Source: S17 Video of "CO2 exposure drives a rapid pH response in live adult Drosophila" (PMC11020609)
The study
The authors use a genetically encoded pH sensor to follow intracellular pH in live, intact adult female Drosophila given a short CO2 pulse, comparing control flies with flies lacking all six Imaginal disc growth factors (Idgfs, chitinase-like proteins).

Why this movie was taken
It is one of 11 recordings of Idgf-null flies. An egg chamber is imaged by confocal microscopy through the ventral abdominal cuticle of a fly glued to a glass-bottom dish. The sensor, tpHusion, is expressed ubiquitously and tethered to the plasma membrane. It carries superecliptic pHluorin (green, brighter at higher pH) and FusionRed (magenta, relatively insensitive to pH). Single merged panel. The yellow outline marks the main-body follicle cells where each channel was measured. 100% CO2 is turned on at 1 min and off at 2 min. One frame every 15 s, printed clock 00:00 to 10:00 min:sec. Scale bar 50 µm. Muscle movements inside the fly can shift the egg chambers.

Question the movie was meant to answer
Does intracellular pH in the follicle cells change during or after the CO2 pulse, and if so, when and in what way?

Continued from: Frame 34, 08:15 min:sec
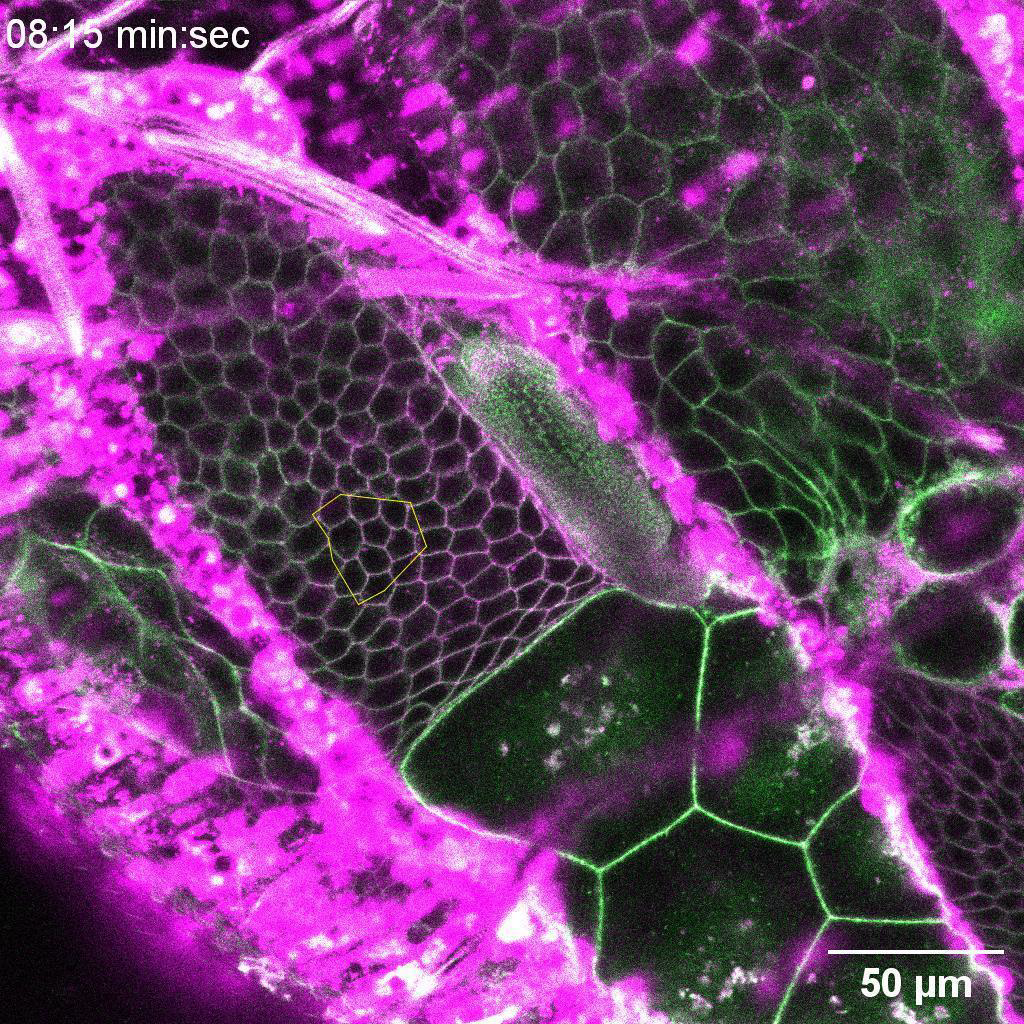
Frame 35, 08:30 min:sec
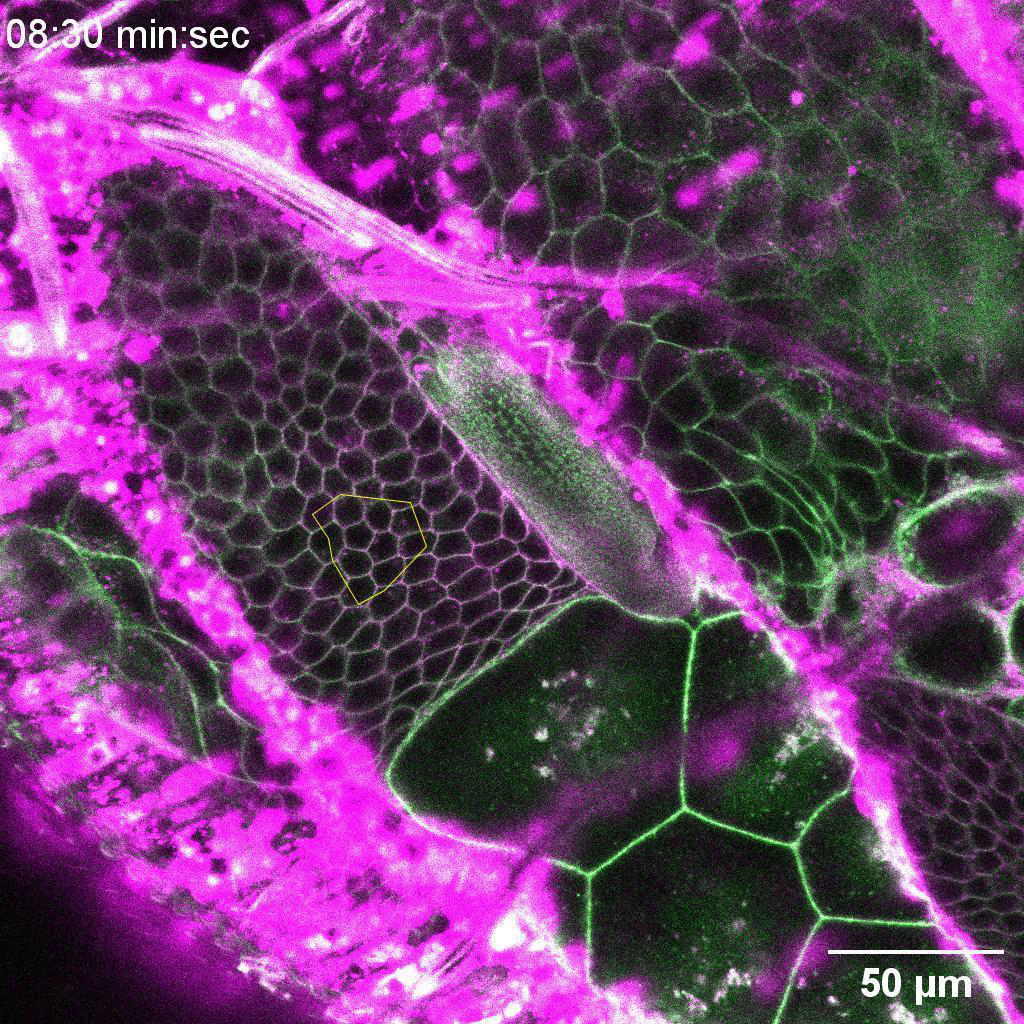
The ovary shows no new pH event. Nurse cell membranes stay strongly pHluorin-biased six and a half minutes after CO2 ended, and follicle cell outlines keep the same pale, nearly mixed look. Those closest to the nurse cells and the speckled body are still faintly pinker, and the measured ratio barely changes, so clearance of the presumed leak is slow over this interval.

What changes is mechanical. The main chamber shifts coherently: nurse cells move about 3–4 µm, follicle cells about 5 µm and the speckled body about 7 µm, all in the same general direction. The small rounded chambers nearby move only about 3 µm, and the neighbouring stretched cells slide about 6 µm another way, so muscle or sheath tension is probably pulling locally rather than moving the whole abdomen. The follicle layer remains unbroken.

The outline stays put while the cells slide beneath it by about half a cell width. It therefore samples a slightly different set of cells, and a small ratio change here need not mean a pH change.

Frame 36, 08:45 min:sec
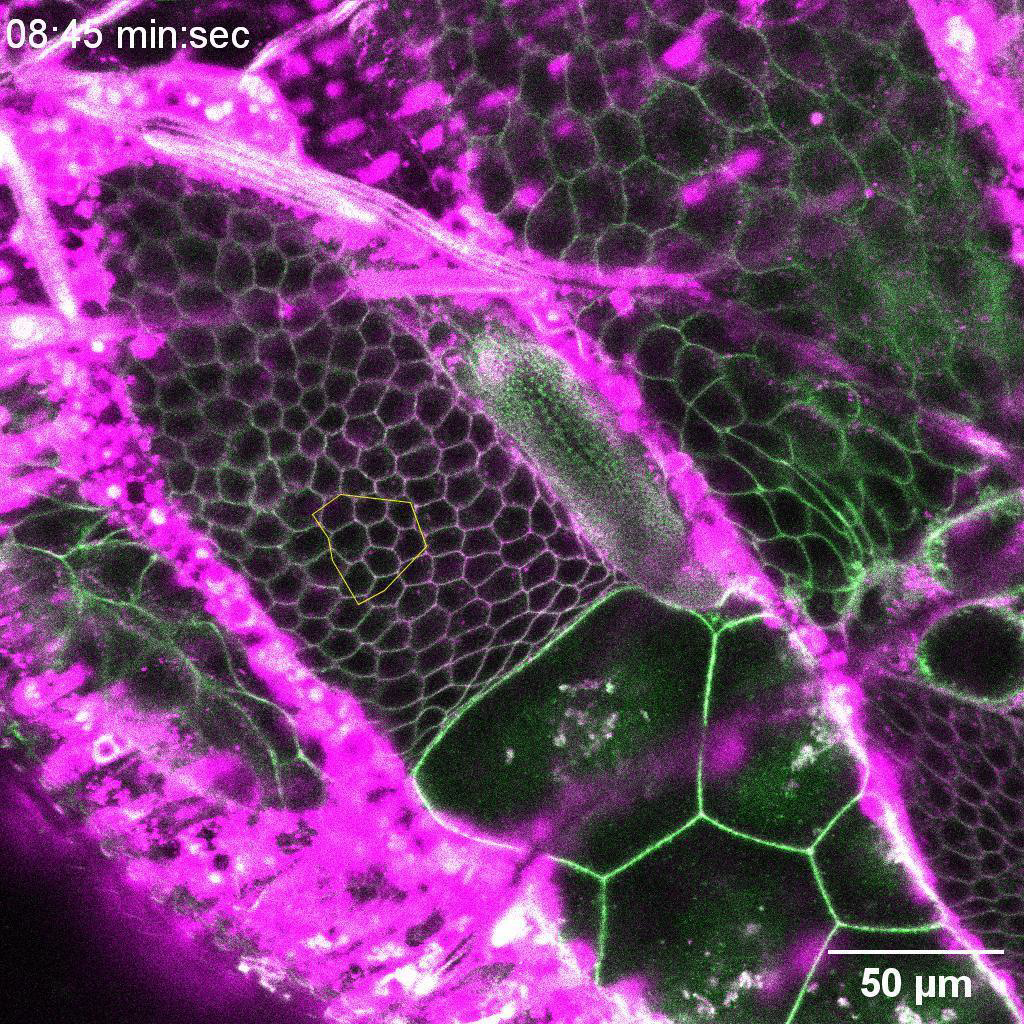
The ovary shows no new pH response; muscle or sheath force is again what changes it. Nurse cell membranes stay strongly pHluorin-biased at their starting ratio, nearly seven minutes after CO2 ended. The follicle epithelium goes on clearing the presumed leak: in the measured region FusionRed-channel light falls by nearly 10% while pHluorin holds, and outlines nearest the nurse cells fade slightly too. The rising ratio here is clearance rather than alkalinisation.

The main chamber springs back, reversing the 08:30 shift, and does so unevenly. Nurse cells move about 5 µm, follicle cells 4–9 µm, most near the nurse cell border, and the speckled body roughly 9–12 µm. Such a reversal fits elastic recoil or an opposing contraction, with some local deformation as well as sliding. The FusionRed-rich band across the nurse cells hardly moves, supporting its position in overlying tissue. The follicle layer stays continuous.

In the chamber on the opposite flank, a larger network of stretched cells becomes visible, probably by moving into the focal plane. Follicle cells slide under the fixed outline again, returning close to the group sampled at 08:15.

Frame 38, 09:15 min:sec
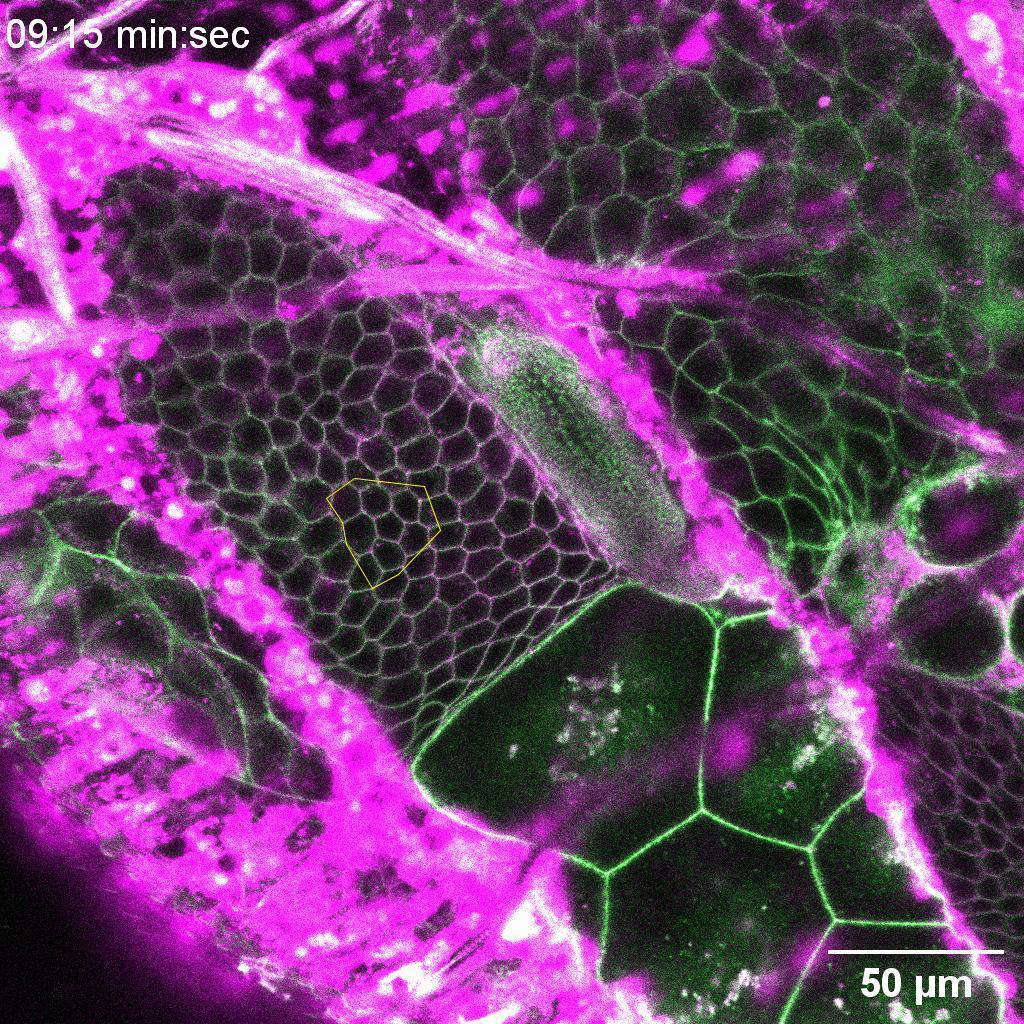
The ovary stays at its post-pulse pH more than seven minutes after CO2 ended, while muscle or sheath force deforms it again. Nurse cell membranes remain strongly pHluorin-biased. The measured follicle outlines remain pale and mixed, with a ratio that has crept up since 08:45, and outlines beside the speckled body are only faintly pinker, so the presumed leak is still clearing slowly.

The tissue barely moves until 09:00, then shifts by 09:15. Rounded cells or small chambers beyond the stretched cells slide about 12 µm toward the main chamber, while its nurse cells move only about 1 µm. Mid-body follicle cells shift roughly 2–4 µm, mainly away from the nurse cells, so the neighbouring chamber takes most of the force and the main chamber stretches or shears only slightly. Its follicle layer stays unbroken. Sharper outlines in the large neighbouring chamber are probably focal.

The outline is moved in the same general direction as the follicle cells, but somewhat farther, so it samples a slightly different group.

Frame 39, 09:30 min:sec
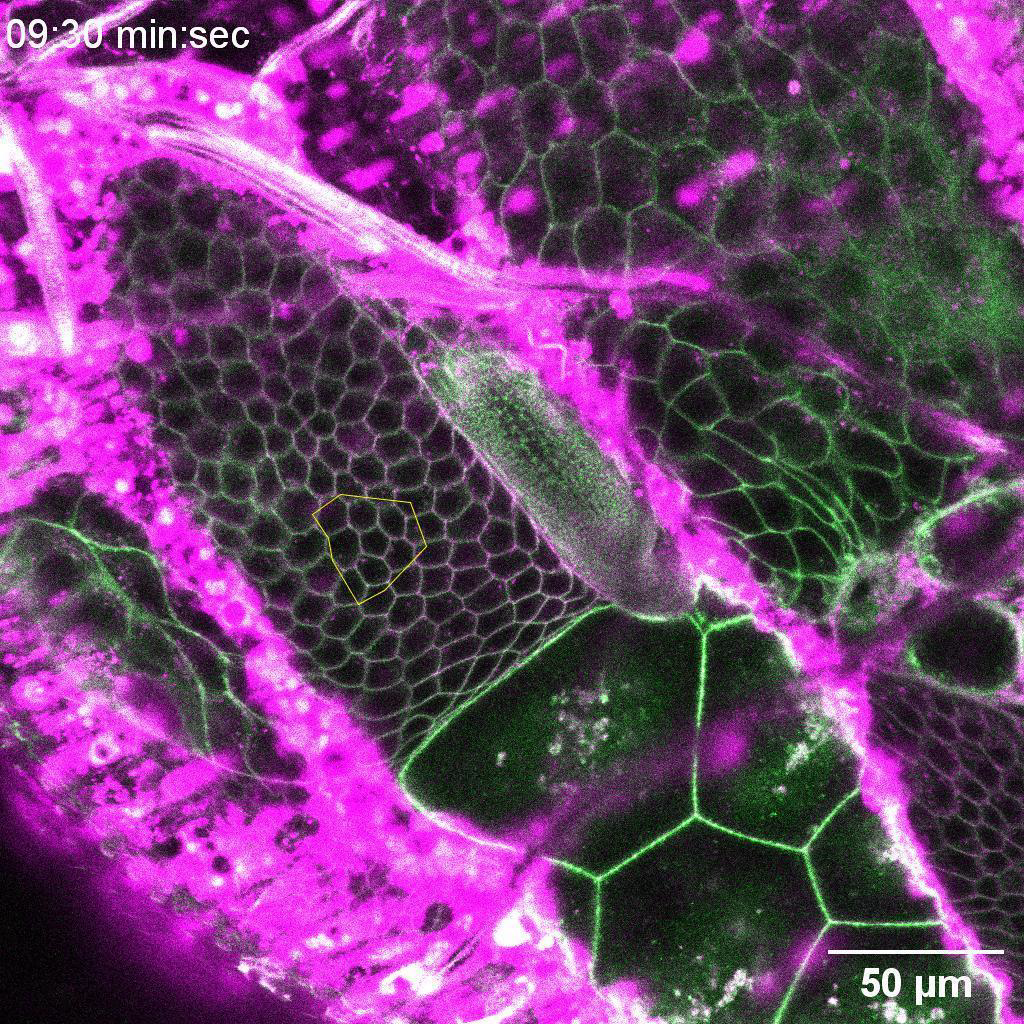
The ovary is pulled the other way after the 09:15 shift, with no visible new pH response. The measured follicle cells move about 6 µm away from the speckled body, more than they moved at 09:15, while the rounded cells or small chambers beyond the stretched cells slide back about 6–8 µm away from the main chamber. The neighbours' reversal fits elastic recoil as muscle or sheath tension eases, but the follicle cells overshoot their earlier position, so an opposing contraction probably contributes.

The main chamber deforms rather than moving as a block: nurse cell junctions shift about 2–4 µm, while the speckled body moves about 9–11 µm. The follicle layer stays unbroken.

Nurse cell membranes remain strongly pHluorin-biased, so pH looks level seven and a half minutes after CO2 ended. In the measured follicle cells the ratio rises a little further as FusionRed-channel light declines, so the presumed leak is still clearing, although a slight FusionRed bias beside the speckled body persists. The outline moves with its follicle cells this time.

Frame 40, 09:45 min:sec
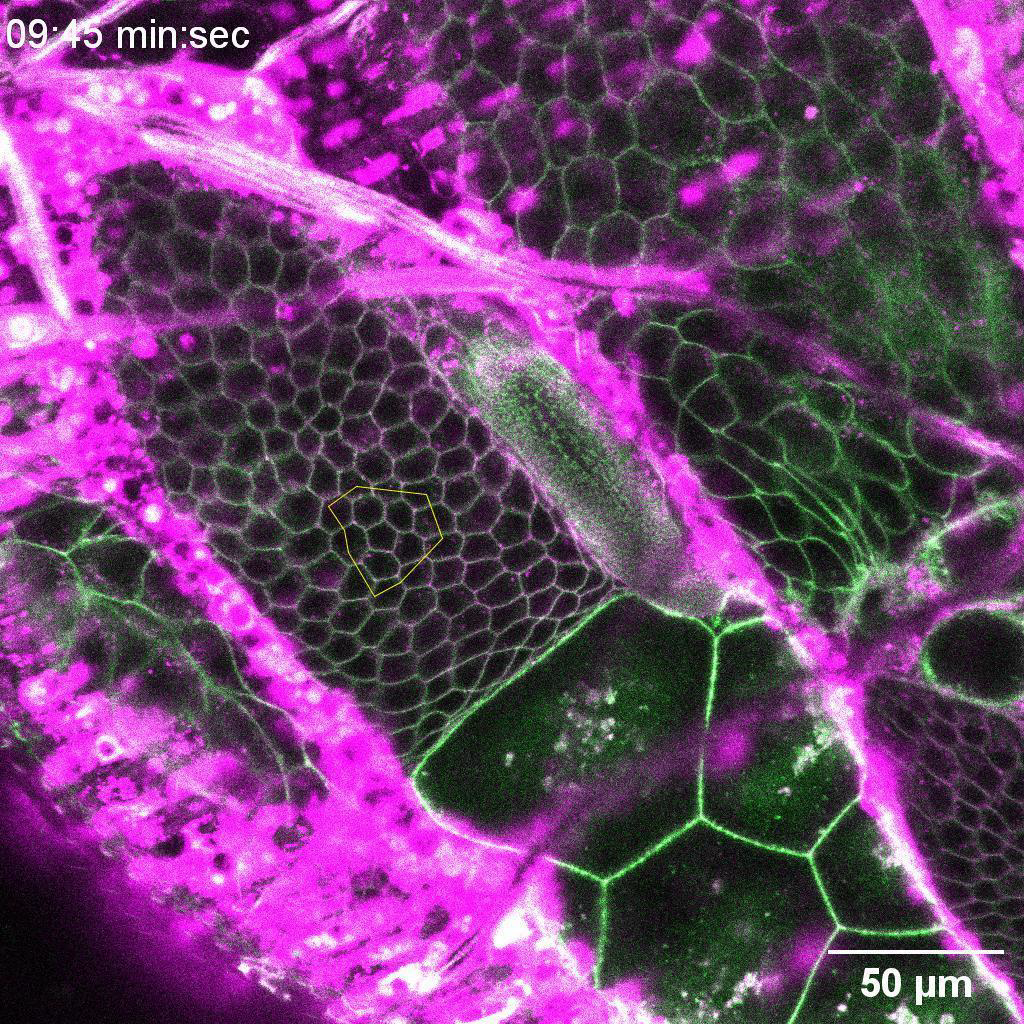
The ovary is pulled again, with no visible new pH response. The measured follicle cells move about 3–4 µm back toward the speckled body, undoing roughly half of the 09:30 shift. The last three intervals look like repeated pulling and release rather than one movement that settled. In isolated tracts the ovarian sheath contracts about six times a minute, and individual ovarioles more often (PMC1526757), so 15 s sampling cannot give the rhythm here.

The main chamber again deforms or rolls: most nurse cell junctions move only about 2 µm, while the end of the speckled body far from the nurse cells moves roughly 9 µm. More follicle cells become visible along the opposite flank, probably as the chamber turns and overlying tissue shifts aside, rather than through cell growth. The follicle layer stays unbroken.

Nurse cell membranes remain strongly pHluorin-biased and measured outlines pale and mixed, so pH still looks level nearly eight minutes after CO2 ended. The outline roughly follows its cells. The measured ratio edges up again and the FusionRed bias beside the speckled body is now very faint, so the leak is almost cleared.

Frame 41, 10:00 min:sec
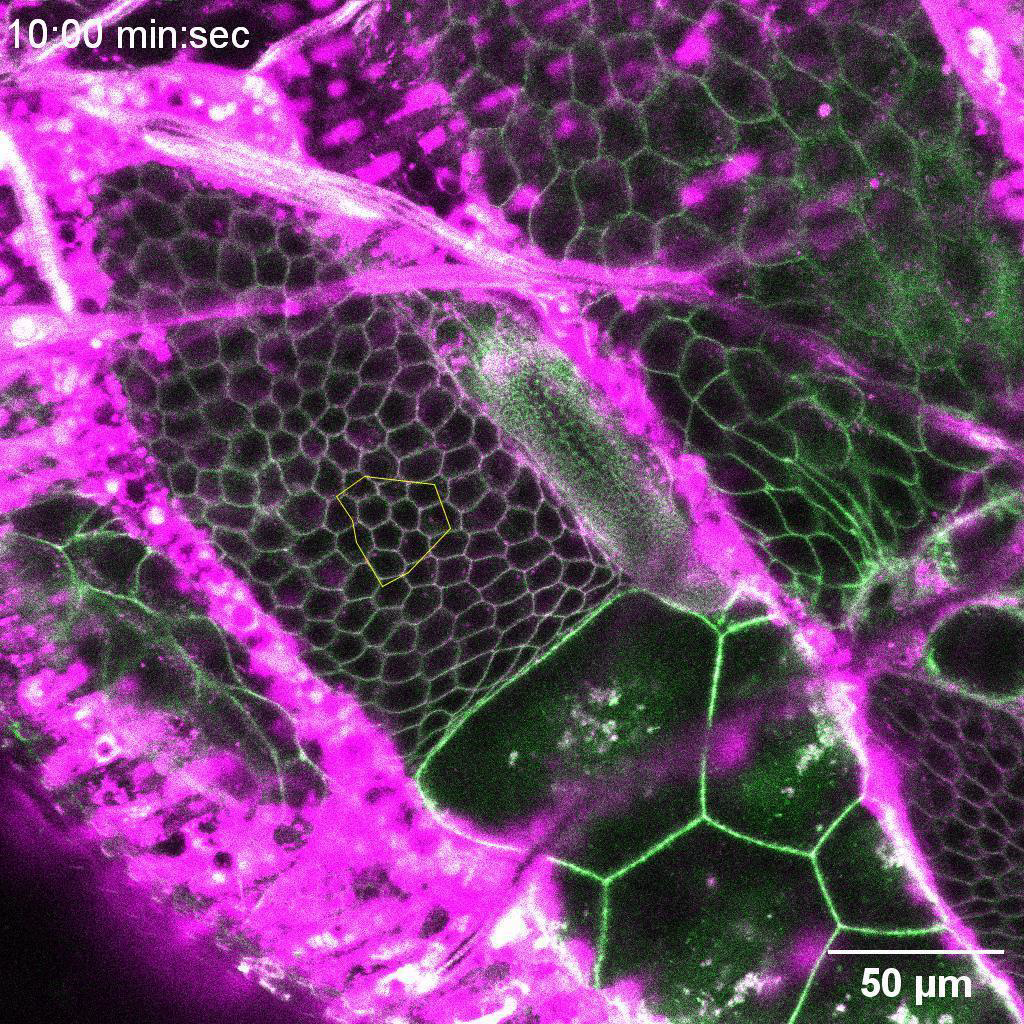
The ovary ends the recording with its pH level, while muscle or sheath force still pulls it gently. The follicle cells move about 1–2 µm in the direction of the 09:45 pull instead of springing back. Cells of the neighbouring chambers shift about 2–3 µm, but most nurse cell junctions move less than 1 µm. FusionRed-rich spots over the large neighbouring chamber stay nearly still, so its cells are sliding beneath overlying tissue.

Eight minutes after CO2 ended, nurse cell membranes and follicle cells far from the leak are back at about their starting ratio. In the measured follicle cells pHluorin also matches its starting level; their ratio remains about 17% lower because FusionRed-channel light is still raised, most simply by residual leak. Overall, these Idgf-null follicle cells acidified within about 15–30 s of CO2 arrival, then recovered over about four to five minutes as gas washout, perhaps aided by acid export, removed protons. So they can recover from this acid load without Idgfs, with no clear overshoot in this fly; whether they differ from controls needs the whole set of recordings.

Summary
In this living Idgf-null fly, follicle cells cover the oocyte beside the germline nurse cells. The membrane-tethered sensor reports pH in both. At rest (00:00–00:45) the follicle ratio of pHluorin to FusionRed was steady near 1.17. CO2 probably arrived through the tracheae and hydrated to bicarbonate and protons. The ratio was already down by a quarter at 01:00, 0.46 at 01:15, and on a plateau near 0.36 from 01:30 to 02:15, while FusionRed still traced an intact honeycomb. Follicle and nurse cells began recovering together at about 02:30 and had regained roughly two thirds of the loss by 05:00, probably through CO2 washout, perhaps with acid export. Nurse cells reached their starting ratio at about 07:15 and stayed there. At 06:00 a red body over the follicle cells apparently ruptured; its signal spread along cell outlines, reached the measured cells by 06:15, and faded slowly until the end. Movement, strong before the gas, almost ceased from 01:30 to 05:30, then returned. The speckled body dimmed and recovered with the same time course as the cells, but less deeply, so it probably combines sensor with autofluorescent yolk or eggshell.

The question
Yes: follicle cell pH falls during the pulse and recovers afterwards. The movie answers this clearly for direction and timing. The fall starts in the 01:00 frame, mostly happens by 01:15–01:30 and persists past 02:00. The same change in nurse cells and neighbouring chambers, at nearly steady FusionRed, argues against movement. Recovery is half complete about two minutes after shut-off. After 06:00 the measured ratio falls and then climbs again because red leaked material enters and leaves the region; that dip is not acidification. At 10:00 its ratio is 0.97, but pHluorin is back at its starting level and FusionRed-channel light is about 20% high. Nurse cells and distant follicle cells match their start, so recovery looks complete, without a clear overshoot in this fly. Ratios are uncalibrated, and one null fly without a control cannot show what Idgfs do.

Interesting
1. Sudden spread of red signal. From 06:00 it follows follicle outlines while cell interiors stay dark, suggesting lateral spaces open to soluble material. It adds almost no pHluorin signal, so it is probably not intact sensor in neutral fluid; the dsRed marker on the mutant Idgf1 allele is one candidate. I am confident it spreads, but moderately unsure about rupture, identity and route; light damage or returning muscle force could be the trigger. Test: spectral imaging, fluorescent dextran injection, and ablation of a similar body in control and null flies.

2. A quiet period. Typical tissue movement falls from 6–7 µm per frame around CO2 onset to 1–2 µm or less from 01:30 to 05:30, then returns while pH is most of the way back. CO2 probably silences sheath and body muscle, as an anaesthetic or through acidified muscle. Confident about the quiet, unsure of the cause. Test: faster imaging with a muscle calcium sensor and mock gas pulses.

3. pH-responsive signal inside nurse cells. Internal clusters are pale at 00:00, FusionRed-dominated at 02:00 and pale again by 06:15, and the cytoplasmic pHluorin haze vanishes and returns. Some sensor probably sits on internal membranes facing the cytosol. Moderately sure, since focus shifts. Test: organelle markers, z-stacks and pH clamping with nigericin.

